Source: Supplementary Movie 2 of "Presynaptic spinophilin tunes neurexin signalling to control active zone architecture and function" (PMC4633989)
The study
The authors study the scaffold protein spinophilin (Spn) at glutamatergic neuromuscular junctions (NMJs) of Drosophila larvae, asking what it does in the structure of presynaptic active zones and in transmitter release.

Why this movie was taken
It is an example recording from an assay of release at individual active zones. The muscle side of the synapse expresses membrane-targeted GCaMP5 (myrGCaMP5), a calcium sensor whose fluorescence reports postsynaptic responses to vesicle release. The caption says control NMJ, 35 episodes of action potential stimulation; the text gives 35 action potentials at 0.2 Hz. This is unsure: the main text instead cites Movies 1 and 2 for spontaneous release without stimulation (about 100 s), so the recording type, and possibly the genotype (control or spn mutant), may differ. Single panel, apparently false-coloured from dark to bright; the yellow outline is not explained. No clock or scale bar is visible in the two frames seen; frame interval is not given, and many frames are repeats.

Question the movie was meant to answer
Where and how often do postsynaptic calcium signals occur across the NMJ during the recording?

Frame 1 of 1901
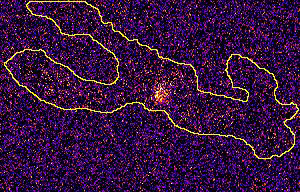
A motor neuron terminal and the muscle under it make up this glutamatergic synapse, and the outline probably traces the branched junction. In other work on larval NMJs, each bouton holds many active zones, where the scaffold protein Bruchpilot helps cluster calcium channels and organise vesicles; spinophilin is needed for efficient Bruchpilot incorporation there (PMC10588984). When a vesicle fuses, its glutamate opens receptors on the facing muscle membrane and calcium enters. MyrGCaMP5, tethered to that membrane, brightens as it binds calcium, so each local flash should report vesicle fusion nearby. The caption says stimulated control, but the outline is identical to that of a junction filmed under stimulation and labelled spinophilin mutant. The length, 1,901 frames, equals that of the control's 98 s spontaneous recording, whereas the stimulated films hold 100 frames per episode. This is therefore probably spontaneous release at a spinophilin mutant junction, at about 52 ms per frame.

At this moment one patch of muscle membrane is responding: a compact myrGCaMP5 signal sits mid-junction, brightest at its centre and fading outward, as expected if calcium enters at one site and spreads. Most of the remaining junction is close to background, with at best a faint rise in the branch beside it. The junction's resting fluorescence is barely visible, probably because baseline was subtracted. A single frame cannot show whether the response is rising or decaying.

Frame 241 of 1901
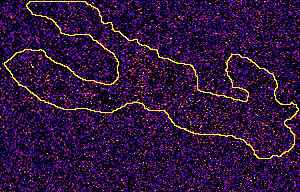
The junction is now at rest after a busy run of local responses: at least 25 clear ones, about two a second, have come and gone since the start. The opening mid-junction response faded within about 24 frames. Meanwhile strong ones arose in the long branch, the trunk's upper edge and the side lobe's base (17–21), then again at the trunk's upper edge (49). Later the lobe's base responded strongly at its outer edge (149), and the strongest response lit the long branch near the fork (181). That branch responded once more, together with a weaker site above the fork (209–213), and no strong release followed.

Each response stayed local and cleared without spreading along the junction; the strongest fell to about a third of its peak in 8 frames, roughly 0.4 s. This fits glutamate receptors closing while the muscle buffers and pumps out the calcium, with slow GCaMP5 unbinding stretching the tail. The mostly staggered onsets and changing sites suggest that each active zone fuses vesicles rarely and on its own; in other work a single active zone typically releases spontaneously less than once a minute (PMC9846329). Brightness differences could reflect vesicle content, receptor supply or focus.

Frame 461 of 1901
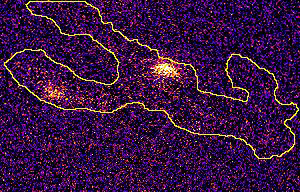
Two well-separated patches of muscle membrane are bright, but at different stages: the trunk's upper edge has just responded, while the far long branch is already clearing calcium from an even stronger response that began 8 frames earlier, about 0.4 s. Dim membrane separates the two and their onsets differ, so vesicles fused at separate active zones at separate times. One action potential invading the whole terminal would have started both together, so this pairing favours spontaneous fusion.

Release had moved around the junction before this. Clear responses arose at the fork (253) and side lobe (297), then a strong, compact one in the long branch beside the fork (321) and one in the trunk toward the far end (341). Two sites in the lower trunk lit together (373), and one of them, or a close neighbour, responded more strongly 8 frames later. After a quiet stretch to about 440, the long branch released twice in quick succession at neighbouring spots (445 and 453), the second being the strongest response so far. The trunk-edge response is broad and slightly elongated, perhaps because neighbouring active zones released together, though one large vesicle could look similar.

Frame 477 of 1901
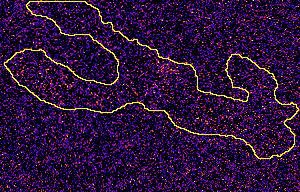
The muscle is clearing calcium from both active patches. The strong trunk-edge response fades in place over several frames and leaves only a trace now, while the long-branch one, which began earlier, becomes diffuse and sinks into the background sooner. Neither travels along the junction, so calcium is probably pumped out and buffered near where it entered as glutamate receptors close. The gradual decline also reflects how slowly GCaMP5 releases calcium, so receptors may have shut well before the signal faded.

During this decay, a small, compact response appeared in the far side lobe, followed by a fainter one, close to noise, near the lower edge of the trunk; both were soon gone. Their sites were dark when the first pair was already bright, so different active zones released at different times. With the long-branch onset also preceding the trunk's, at least three and probably four sites have released one after another within about 16 frames, as independent spontaneous fusions would.

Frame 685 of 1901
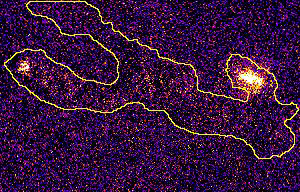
Vesicle release has just driven the strongest muscle response so far, in the side lobe, while a smaller, compact one lights the tip of the long branch. Both sites were at background 4 frames earlier, so calcium entered within about 0.2 s. The side-lobe signal has a saturated core and a halo reaching past the outline. Several vesicles could have contributed, but neighbouring active zones rarely release spontaneously together (PMC9846329), so one large vesicle or a dense receptor field is at least as likely. The two sites are at opposite ends with no bright track between them, so they reflect separate release; two fusions among so many may coincide by chance.

Earlier in the interval, clear responses came and went across the junction. The upper branch gave its first well-resolved one (509), then a weaker one (569). The long branch released strongly four times at shifting spots (525–533, 641 and 665), the last nearly matching the present response. The lower trunk joined at 533, the side lobe's base at 581, and the trunk's upper edge at 605 and 645. Three weak patches around 653 were partly leftovers of responses that had begun a few frames apart, not one volley.

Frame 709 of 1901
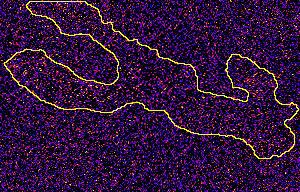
The muscle has returned the side lobe almost to rest, clearing the largest calcium load so far without passing it to neighbouring membrane. The side-lobe signal drops steeply at first, losing its saturated core, then trails off as a weak haze over the same spot, with barely a trace left now. Its halo dims along with the centre instead of travelling outward, which fits local buffering and pumping, with slow calcium unbinding from GCaMP5 probably stretching the tail. The response at the tip of the long branch sinks into noise sooner; being smaller, it would do so even if both sites cleared calcium at the same rate.

While the side lobe was still fading, a small response appeared in the long branch near the fork and was soon gone. That membrane had not stood out when the first pair was bright, so another active zone probably released later. As before, this staggering fits an independent spontaneous fusion.

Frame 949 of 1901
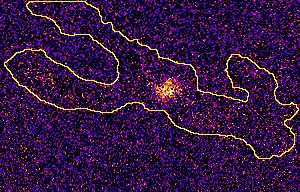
The muscle is responding to fresh release mid-junction, on membrane that was at background two samples earlier; the signal began 4 frames ago and has just peaked. Release has moved around the junction throughout this interval, with about two dozen clear responses in 240 frames. A strong fork response began first (737), a compact one in the side lobe followed 4 frames later, and a strong one in the long branch 4 frames after that. Seen at one moment they look like a volley, but their staggered starts fit separate spontaneous fusions. The fork then released again (777) and a strong response lit the trunk's lower edge (789). Another strong one arose in the long branch (813), then smaller ones above the fork and in the long branch (853–857). The strongest of the interval, again in the long branch (905), was flanked by two weaker trunk responses that began 4 frames apart.

The lower trunk edge released twice at the same spot, 44 frames apart (789 and 833), after its first signal had decayed fully, so vesicles fused again at one active zone or a close neighbour. Most other successive responses were at different places, consistent with rare release at each active zone.

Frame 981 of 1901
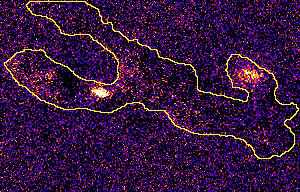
Release continues to hop between sites, and now the side lobe has released twice in quick succession. The muscle cleared the mid-junction calcium in place; as it faded, a strong response arose in the trunk near the side lobe, then a weaker one in the lobe itself. Both dimmed gradually, but the lobe has just brightened again at nearly the same spot, beyond its earlier level. Decay cannot do that, so vesicles fused again there, at the same active zone or a close neighbour; this image cannot separate them.

At the same moment, long-branch membrane near the fork shows a very bright, compact response, with weaker signals at the fork and farther out in the branch. This is the widest co-activation so far, yet it raises only about a sixth of the junction. When the same junction is stimulated, a quarter to a half brightens in a pattern this one does not match. Near-coincident spontaneous fusions are therefore likelier than an action potential. A dark patch nearby, absent just before, may reflect slight muscle movement against the subtracted baseline, so some of the weaker contrast is uncertain.

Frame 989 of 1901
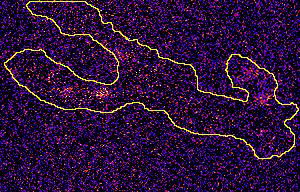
The muscle is clearing the latest calcium load while release continues at a lower level. In the side lobe, the signal fades steadily in place. As it fades, a weak response arises at the lobe's base, on membrane that was still dark partway through the decay. This is more likely a later fusion at another active zone than calcium spreading from the lobe, since no bright front crosses between them.

In the long branch, the very bright core near the fork falls to about half in 4 frames and a third in 8, leaving a grainy patch. That is the usual course of responses at this junction, so the flash can be explained by calcium entry and clearance alone. The dark area beside it disappears within 4 frames, much faster than calcium signals decay; slight muscle movement against the subtracted baseline remains a possible cause of that patch, but this is a guess. A small spot then appears just beside the former dark area and dims; it could be fresh release or membrane returning to position.

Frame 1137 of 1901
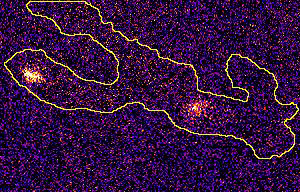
Two distant groups of active zones have released onto the muscle in quick succession: a strong, saturated response lit the tip of the long branch about 4 frames ago and is already declining, and a broader, weaker one has now risen in the middle of the trunk. The membrane between them is dim and their onsets differ, so calcium entered separately at each. The tip also responded earlier in the movie, less than one response width away, so active zones there, or close neighbours, have probably released again after recovering.

Beforehand the muscle cleared the long-branch and side-lobe calcium to near rest, and the junction stayed nearly quiet for about 55 frames, with only weak signals in the lower trunk and upper branch. The fork then released (1053), followed by the trunk toward the far end (1061). The fork released again at the same spot (1073), only 20 frames, about 1 s, after its first response and well above the remaining tail. The trunk's upper edge (1085) and lower edge (1121) came next. Solitary, staggered responses like these fit independent spontaneous fusions.

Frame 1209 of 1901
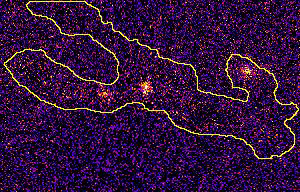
Three separate groups of active zones have released onto a quiet junction within 4 frames or so. The long-branch site beside the fork came first and is already fading, while the fork and side lobe have just brightened compactly. Dim membrane lies between them, so calcium probably entered independently at each. Their starts are close but not all together, and three sites are few beside the junction-wide brightening seen when this junction is stimulated, so chance coincidence of spontaneous fusions is the likelier reading.

Before this, the muscle cleared the earlier pair of responses, the long-branch tip taking longer because its starting signal was larger. The upper branch then gave a clear, strong response near its end (1153), the brightest it has shown, so active zones there can release. A strong response followed at the fork (1161), close to the spot that released twice in the previous interval; it dimmed in place before disappearing. The current fork response is displaced from that spot by roughly one response width, toward the trunk. A neighbouring active zone therefore probably released, rather than the same one repeating.

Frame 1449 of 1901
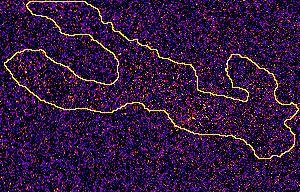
The junction ends the interval nearly quiet, with only a trace left at the trunk's lower edge, after active zones released at one site after another. As the opening responses cleared, a clear one appeared at the side lobe's base (1241). A strong one then lit the long branch (1273), and 12 frames later its neighbour, slightly nearer the fork, released before the first had faded, so the two merge into an elongated patch. The upper fork (1293) and two trunk sites (1329 and 1337) followed. The outer long branch then released three times within about 50 frames (1369, 1397 and 1421) at spots about a response width or less apart, the first and last with saturated cores. Finally the trunk's lower edge gave an equally strong response (1429). Mostly solitary, staggered onsets at shifting sites are what independent spontaneous fusions would produce.

Slight dark patches now mark recently active membrane, notably in the outer long branch. The muscle probably has not fallen below resting calcium; a baseline that includes the earlier response would over-subtract there, and this could hide weak repeat release at those sites.

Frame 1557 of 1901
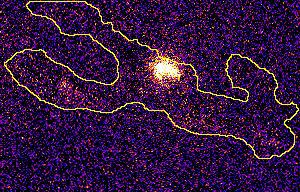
Active zones along the upper edge of the trunk have just driven one of the largest muscle responses in the recording. A modest signal had appeared close by 4 frames earlier, on membrane that was otherwise at background, and now a saturated myrGCaMP5 core with a halo crosses the outline. That step could be one response still rising or a second fusion beside the first. This edge gave weaker responses earlier, so release there probably varies in size: vesicle content, more than one vesicle, or focus could all matter. The haze in the long branch is mostly leftover calcium from an equally large response that began 12 frames before and has decayed in place.

Earlier in the interval, the long-branch tip released strongly (1461) and, 4 frames later, so did a neighbouring site nearer the fork. Two strong responses followed beside the fork, the upper one first (1469–1481), then one at the side lobe's base (1501). The trunk's lower edge responded twice (1529 and 1541), the second time more strongly. The dim gap between the fork pair suggests two separate release sites. Nearly every apparent pair began at different moments, which favours spontaneous fusion.

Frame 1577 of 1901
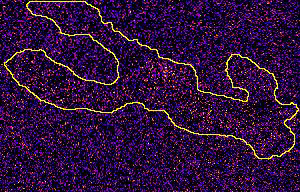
The muscle is clearing the large calcium load at the trunk's upper edge while a different group of active zones releases onto the side lobe. The edge response loses its saturated core within the first few frames, then thins to a weak haze over the same spot that is now barely above noise. It shrinks rather than travels, so local buffering and pumping again explain it, with slow GCaMP5 unbinding probably stretching the tail.

Midway through that decay, a modest response arises in the side lobe, brightens, then fades. The lobe was dark when the edge response was strongest and no signal crossed between them, so a separate, later spontaneous fusion is likely.

The long-branch haze briefly became brighter and more compact, slightly nearer the fork, before dispersing. Leftover calcium should only have dimmed, so a small, separate release there is probable.

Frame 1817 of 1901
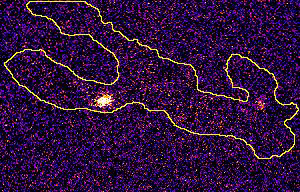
Active zones in the long branch near the fork have just driven a strong, compact muscle response, while others release weakly at the side lobe's base. The same long-branch spot gave a clear response about 124 frames, some 6 s, earlier (1693) and had decayed to background in between. Vesicles therefore probably fused there twice, at one active zone or close neighbours. No dark patch adjoins this bright core.

Before this, release visited most of the junction, with about nineteen clear responses. The fork responded at 1605 and again, at a slightly different spot, at 1645. The trunk followed (1657 and 1689), then the side lobe's base strongly (1725). The trunk's upper edge responded strongly again (1749), where the earlier saturated response had been, and the long branch did the same 12 frames later (1761), at the spot that gave a large response before it. A neighbouring long-branch site nearer the fork came 8 frames after that. The upper edge stayed slightly darker than background after its first large response, supporting baseline over-subtraction there. Staggered onsets continue to fit spontaneous fusion.

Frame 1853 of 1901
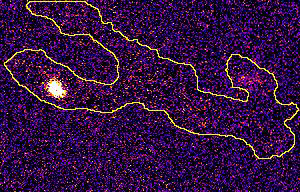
Active zones in the long branch, nearer its tip, have just driven one of the largest muscle responses of the recording, while the muscle is still clearing calcium from a weaker release in the side lobe. The lobe responded first, when the long branch was at background; the saturated myrGCaMP5 core then arose as the lobe dimmed. No signal crossed the dim trunk between them, so two separate groups of active zones released in sequence. That stagger, about 8 frames or 0.4 s, fits independent spontaneous fusions better than one synchronous volley. The lobe signal is now broad and coreless because it is well past its peak.

Beforehand, the near-fork response lost most of its brightness quickly, then lingered faintly in place before disappearing, as in earlier decays. The new site lies well beyond that spot, so different active zones released. A similarly strong response arose in this part of the branch earlier, so these zones or close neighbours may have released again.

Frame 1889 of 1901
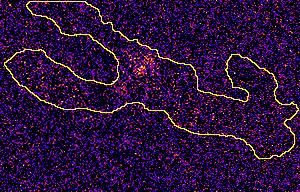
Active zones are releasing one after another, and the muscle clears each calcium load before or while the next arrives. As the long-branch response fades in place, the side lobe, which had been dim, brightens strongly at nearly the same spot. Decay cannot do that, so vesicles probably fused there again, at the same active zone or a close neighbour. A strong response then arises in the upper trunk beside the fork. As it wanes, a smaller one lights the fork's lower side across a dim gap, so this is probably separate release.

The broad, weak signal now in the upper trunk has strengthened from faint haze and lies slightly farther from the fork than the earlier response there. Neighbouring zones probably released, although its coreless shape could reflect defocus.

At least four staggered onsets within 36 frames, just under 2 s, strengthen the case for spontaneous fusions. Under stimulation this same junction brightens at many sites together once every 100 frames and then falls silent over most of its area; a run of single sites like this one is a different pattern.

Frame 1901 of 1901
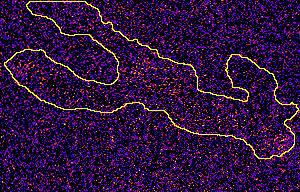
The muscle ends the recording still clearing calcium, while another group of active zones has just released. As the upper-trunk response beside the fork faded in place, a clear myrGCaMP5 response arose at the trunk's rounded far end, against its edge. That membrane was at background one sampled moment earlier, and nothing bright crossed the trunk, so this is probably a separate fusion. It has already dimmed in place to a grainy patch. Meanwhile, faint signal has appeared at the long branch's tip, perhaps a weaker later release, though it is close to noise, as is the diffuse trunk haze.

This extends the staggered run. Across the movie, release visited most parts of the junction, usually one or a few sites at a time, and new responses started as randomly in time as independent events would, with no rhythm. Release was therefore almost certainly spontaneous. Some regions responded repeatedly, but the movie does not resolve individual active zones or show by itself what spinophilin contributes.

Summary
At this larval neuromuscular junction, active zones in the motor neuron release glutamate, receptors on the facing muscle admit calcium, and membrane-tethered myrGCaMP5 reports where. The recording is almost certainly spontaneous release, probably at a spinophilin mutant junction, despite its caption. Its outline is identical to that of the stimulated film labelled spinophilin mutant, its length equals the control's 98 s spontaneous recording, and it lacks the junction-wide brightening every 100 frames that both stimulated films show. Release was local throughout and never settled into a rhythm. Apparent pairs mostly began at different moments: long branch then trunk (453, 461), long-branch tip then trunk (1133, 1137), side lobe then long branch (1845, 1853). The side lobe and long-branch tip at 685 are an exception. The muscle cleared calcium in place, to about a third of the peak in 8 frames (0.4 s) and to a tenth in about 20, with no wave along the junction. This fits receptor closure, buffering and pumping, with slow GCaMP5 unbinding probably stretching the decay.

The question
Where: the long branch, fork, trunk, side lobe and its base all responded often. The upper branch gave a few clear responses (509, 1153), and the trunk's far end very few (1897). Several spots responded repeatedly (789 and 833; 1053 and 1073; 1693 and 1817), but broad signals do not resolve individual active zones.

How often: about 156 clear responses began, roughly 1.6 per second at 52 ms per frame; stricter or looser criteria give 112 to 174. Their number was similar from quarter to quarter (40, 44, 29, 43). Counts per moment vary as expected from independent random events, whereas under stimulation they bunch strongly. Brief or dim responses and neighbours releasing together are undercounted. The control's spontaneous recording gives 185 by the same criterion in a smaller outlined area, but with one junction per genotype and unknown display scaling this does not show what spinophilin does.

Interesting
The upper branch released about a third as often per area as the whole junction, and the same branch barely brightens when this junction is stimulated. It may hold fewer active zones, have fewer receptors or lie out of focus. Confidence is moderate to high that it is weak in both modes, low on cause. Staining the same junction for Bruchpilot and glutamate receptors, with refocused imaging, would test this.

The trunk's far end brightens with stimulation but gave only two clear spontaneous responses, where about eleven would be expected for its area. In other work, spontaneous and evoked release probabilities of single active zones are not correlated (PMC9846329), so this end may favour evoked release. Confidence is moderate for the difference here, low on cause; longer recordings of both modes, aligned to Bruchpilot, would test it.

Some spots released again within seconds, but repeats were no more frequent than when the same responses were shuffled in time, so chance explains them here. Response size varied within regions, as at the trunk's upper edge (weaker at 1085, saturated at 1557). Vesicle content, several vesicles or focus could be responsible; faster imaging with simultaneous electrophysiology could separate single from multiple fusions.

